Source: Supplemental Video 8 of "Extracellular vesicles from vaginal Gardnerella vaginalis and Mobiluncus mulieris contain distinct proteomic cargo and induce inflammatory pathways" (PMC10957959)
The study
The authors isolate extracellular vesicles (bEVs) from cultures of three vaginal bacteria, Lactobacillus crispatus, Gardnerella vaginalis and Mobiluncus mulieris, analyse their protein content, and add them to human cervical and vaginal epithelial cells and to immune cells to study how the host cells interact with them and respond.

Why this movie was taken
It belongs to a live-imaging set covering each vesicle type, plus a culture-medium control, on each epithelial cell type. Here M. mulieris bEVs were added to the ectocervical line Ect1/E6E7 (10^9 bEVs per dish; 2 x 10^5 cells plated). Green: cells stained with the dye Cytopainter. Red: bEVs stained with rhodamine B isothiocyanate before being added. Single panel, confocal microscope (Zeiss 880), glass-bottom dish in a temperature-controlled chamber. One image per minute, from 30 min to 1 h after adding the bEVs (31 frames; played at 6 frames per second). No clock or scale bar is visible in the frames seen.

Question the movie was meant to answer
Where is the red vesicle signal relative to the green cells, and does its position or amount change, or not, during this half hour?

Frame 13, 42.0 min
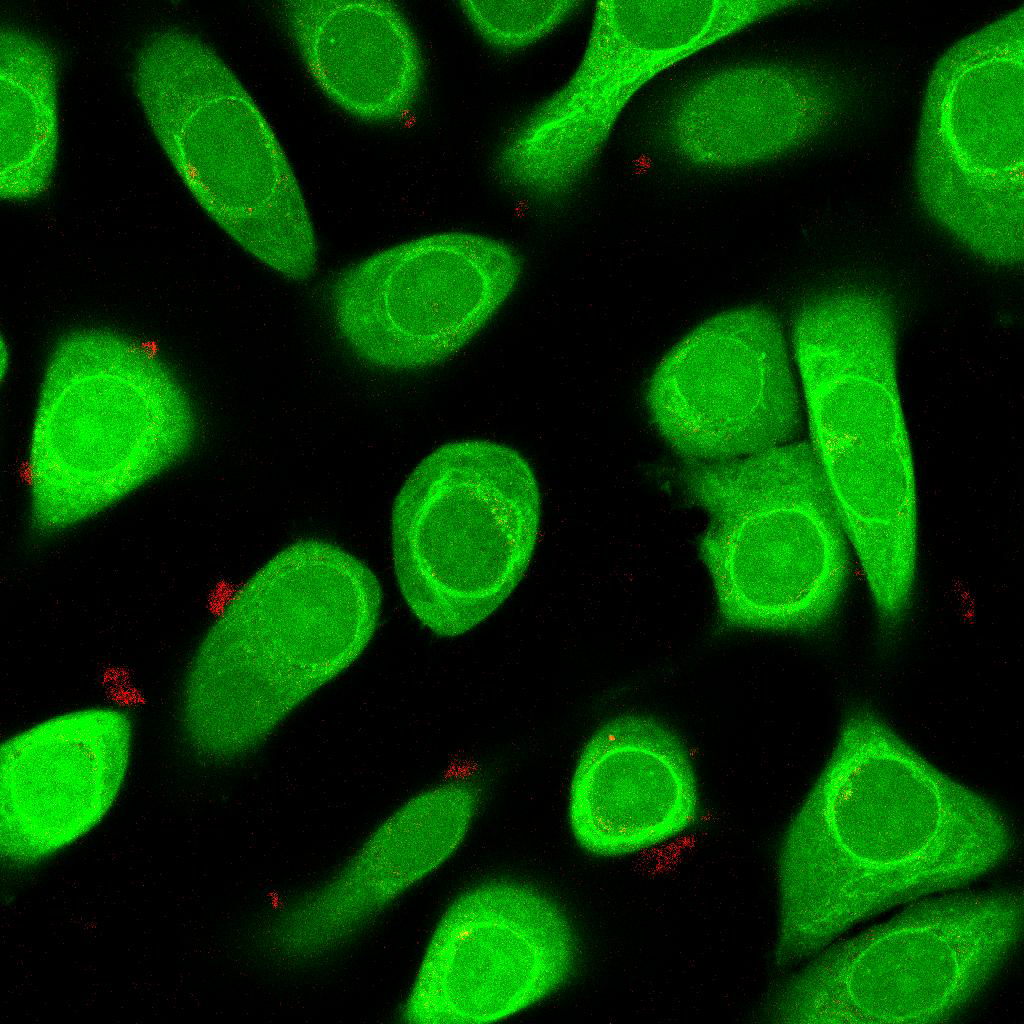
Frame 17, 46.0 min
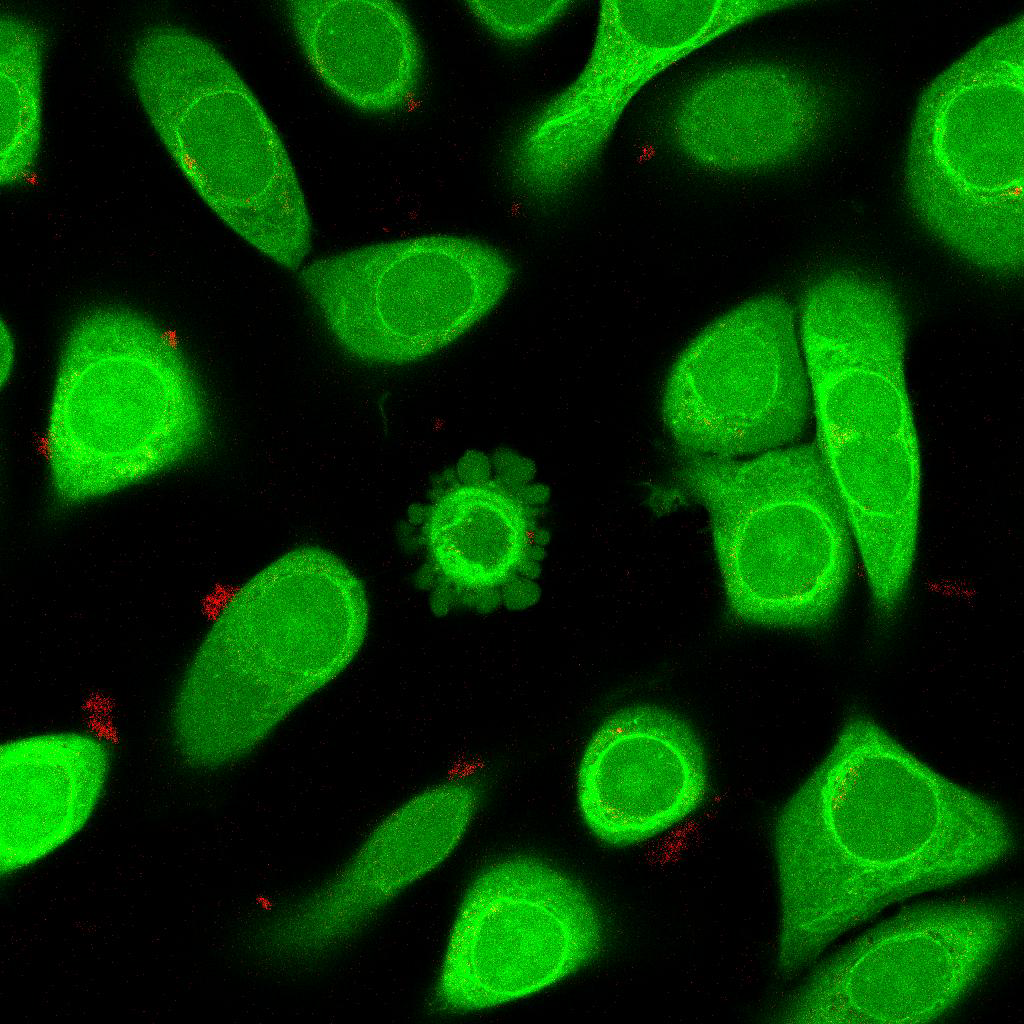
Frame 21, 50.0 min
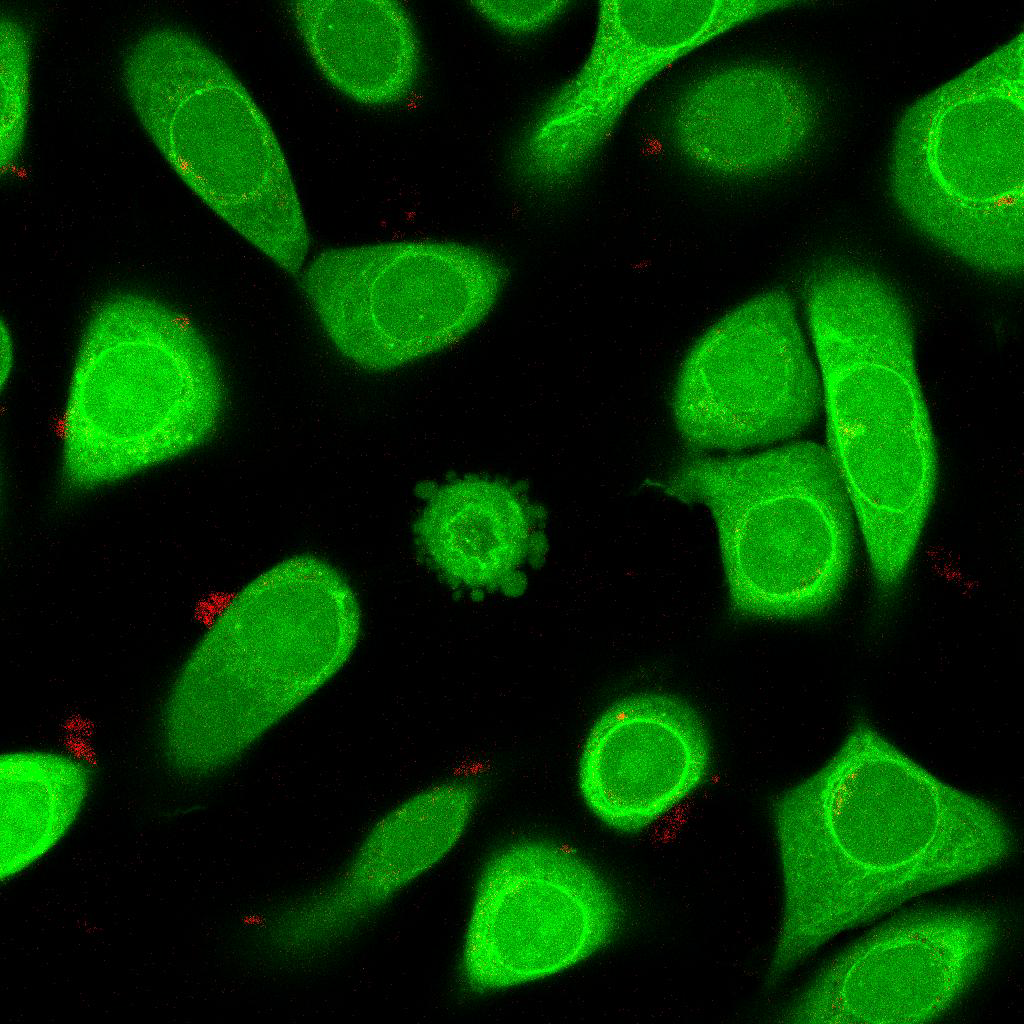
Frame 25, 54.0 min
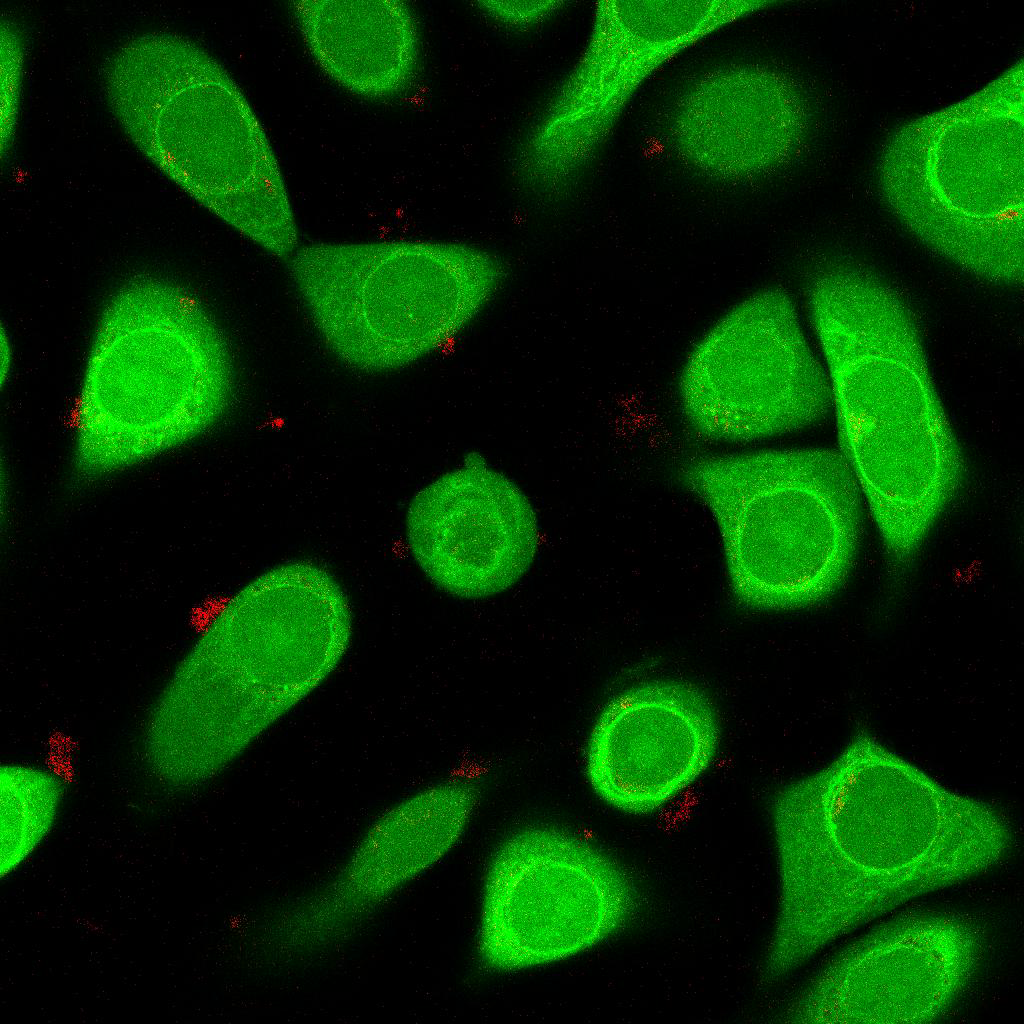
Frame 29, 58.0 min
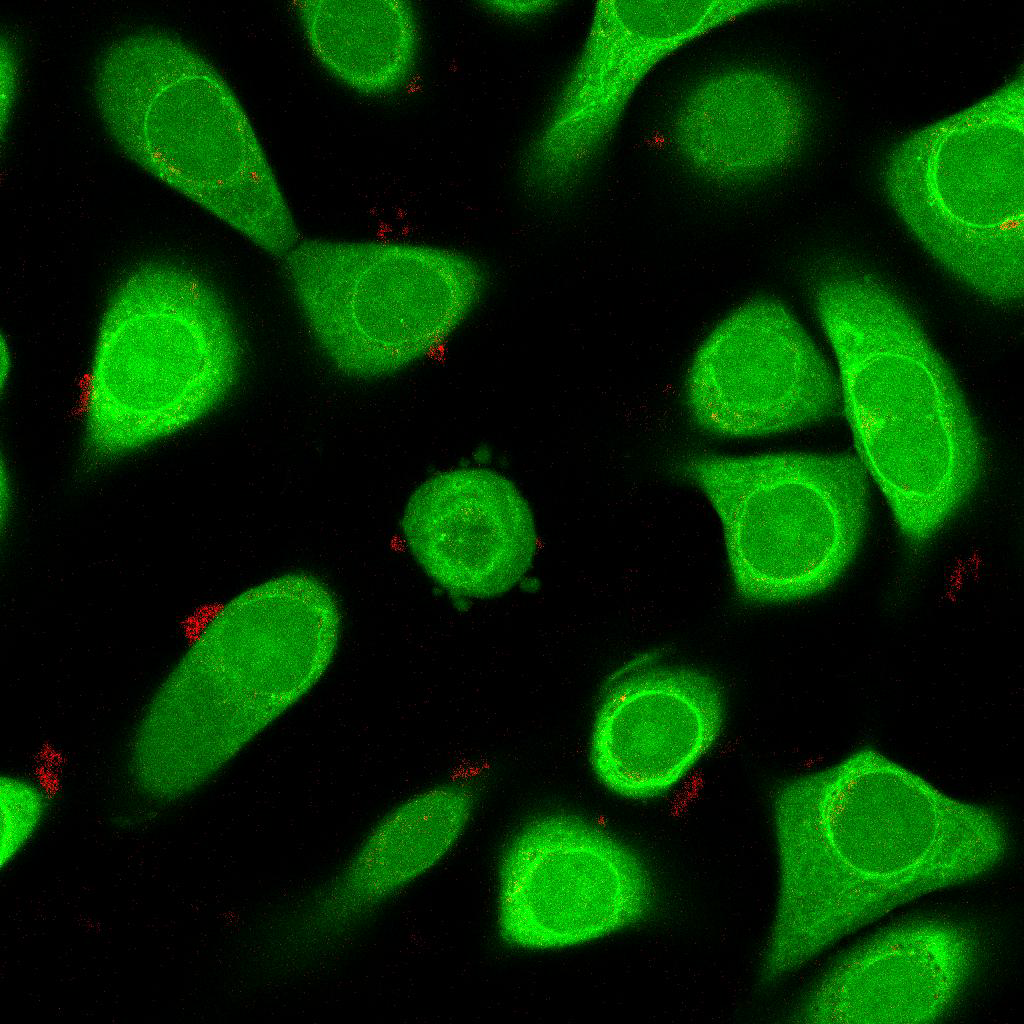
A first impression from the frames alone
Violent blebbing stops and the cell becomes a stable, dye-filled sphere with a crumpled inner rim. Seen: the cell rounds by 43 min, buds at 44, carries large blebs at 46-48, is nearly smooth at 54, then makes only small transient buds to 60. It keeps its dye; its nuclear outline narrows by about half and partly re-expands. Known: execution-phase apoptosis commonly proceeds to fragmentation, whereas a living cell can reseal blebs by rebuilding its cortex. Inference: this could be recovery, stalled apoptosis, or mitotic rounding with an unstable cortex. The early, roughly isotropic collapse and crumpled rim are unusual for ordinary mitosis, but the granular centre and concentric membranes of the final sphere would fit late prophase or prometaphase. A similar rounding in the medium control means vesicles need not be the cause.

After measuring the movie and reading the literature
A dying-looking cell bubbles, then smooths over
In this movie one cell rounds up, bubbles violently for about eight minutes and becomes a mostly smooth ball that keeps its dye and has a wrinkled, shrunken-looking nucleus; ordinary cell death by apoptosis fits best, but no test for death was made and the movie ends too early to see the cell's fate.

The tests that would decide this (caspase activity, DNA state, membrane permeability, fate after 60 min) were not made and cannot be made from these files. What follows rests on one cell.

That cell pulls in, is almost round by 43 min, buds at 44, carries large blebs until about 50 and is mostly smooth by 52-53 min. Protruding area rises from zero to 13% of the body and falls to about 1%, with a small burst at 58 min. Its cross-section drops from 25,926 to 12,320 px and settles near 14,000. The rim around the nucleus contracts from 56.5 to 27 px in radius, crumples, then relaxes to 37. Whole-cell dye falls to 0.94, within the neighbours' 0.88-0.95, although rim and centre dim more, to 0.84 and 0.80. There is no focus jump or repeated frame.

I read this as execution-phase apoptosis ending in an unfragmented round cell, at about 70%. Such round-shaped apoptosis with a maintained membrane is described, and contraction with blebbing is a known ROCK1-driven step. One cell in one of five other movies, with G. vaginalis vesicles, goes from blebs to a smooth sphere that lasts for the rest of the recording (by eye; automatic measurement failed). No other movie shows the whole sequence.

Several measurements go against me. Dye concentration did not rise as the section halved, so real shrinkage is unproven and rounding out of plane may explain much of it. The nuclear outline re-expands. Buds persist. Recovery after blebbing is published, and this record ends eight minutes after smoothing. Mitosis is less likely because two of two mitotic-looking cells did not collapse, but they were identified by shape alone and one also has small blebs nearby.

A vesicle cause is untested. One control cell collapses from 36,750 to 15,952 px over nine frame intervals and buds in the last frame, which argues against a need for bacterial vesicles; red spots do sit at the edge of our cell.

The passages and figures I opened do not report the event; bulk LDH at 24 h would not register one cell. Supplementary Fig. 2 labels this field endocervical while the caption says ectocervical, and six of six fields examined show that inversion by eye, so the cell line is uncertain.

Seen: shape, rim and dye over time. Inferred: apoptosis. Untested: cause, viability and fate.

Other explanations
(1) Recovery or transient stress blebbing, about 14%. For: dye kept on whole-cell mean, blebs retract, nuclear outline partly re-expands; recovery after blebbing is published. Against: no respreading in the 8 min after smoothing; published recoveries that I read followed stressor removal. Needs hours of follow-up: cannot be run.
(2) Mitotic rounding with unstable cortex, about 12%. For: rounding, granular centre; the mitotic-looking cell in Video 2 also shows small blebs nearby (frames 1, 25). Against: 2 of 2 mitotic-looking cells that I examined (one in Video 2, one in Video 5) did not collapse and show a wide clear zone; the Video 2 cell stays at 27,000-33,000 px. Both are identified by shape only, magnification is assumed equal, and slice area depends on focal height. Needs a DNA dye: cannot be run.
(3) Lytic death, about 2%: no clear dye loss; but rim and centre dimmed more than neighbours, and if the dye is protein-bound, retention is weak evidence of an intact membrane.
(4) Focus or other artefact as the main cause, about 2%: no sharpness jump elsewhere; out-of-plane rounding still contributes to size.
Vesicle trigger (overlay, not exclusive): untested. Against: onset in 1 control cell; few red spots. For: a red spot touches the cell edge from about 42-46 min and two remain at its sides to 60 min. One event per movie cannot establish or exclude a link.

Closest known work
Nearest: PMC5713361 (opened, passages), review of round- versus irregular-shaped apoptosis. Same: contraction, blebbing, rounded end state, membrane maintained. Differs: genotoxic drugs, other cell lines, microtubules imaged. Left as new: only one more unmarked example, in cervical cells, with a perinuclear-rim time course. Also opened as passages: PMC8087448, ROCK1 cleavage drives apoptotic contraction and blebbing in TNF/CHX-treated fibroblasts; the end of blebbing was not in what I read. PMC6170572, reversal of apoptosis after blebbing and shrinkage, mostly after washout. PMC10329692, neuronal cells recover after blebbing when ethanol is removed. PMC4807848, sudden rounding stores excess surface as bleb-like protrusions. PMC10957959, source paper.

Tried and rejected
Splicing or focus jump: rejected. Bleaching alone: neighbours fade similarly. Automatic measurement of the Video 5 sphere failed twice (a check merged it with neighbours; a check detected it only at frames 1-2), so that repeat rests on the eye. A check values before 41 min include the neighbour and were not used. Micrometre sizes not used. Rates per condition not computed: 1 full event, 2 partial ones, cells per field not counted. The 46-frame movies exceed the stated 31, so their events are given in frames, not minutes. After review the tool budget was exhausted; no new test could be run, and the changes are corrections from existing outputs.

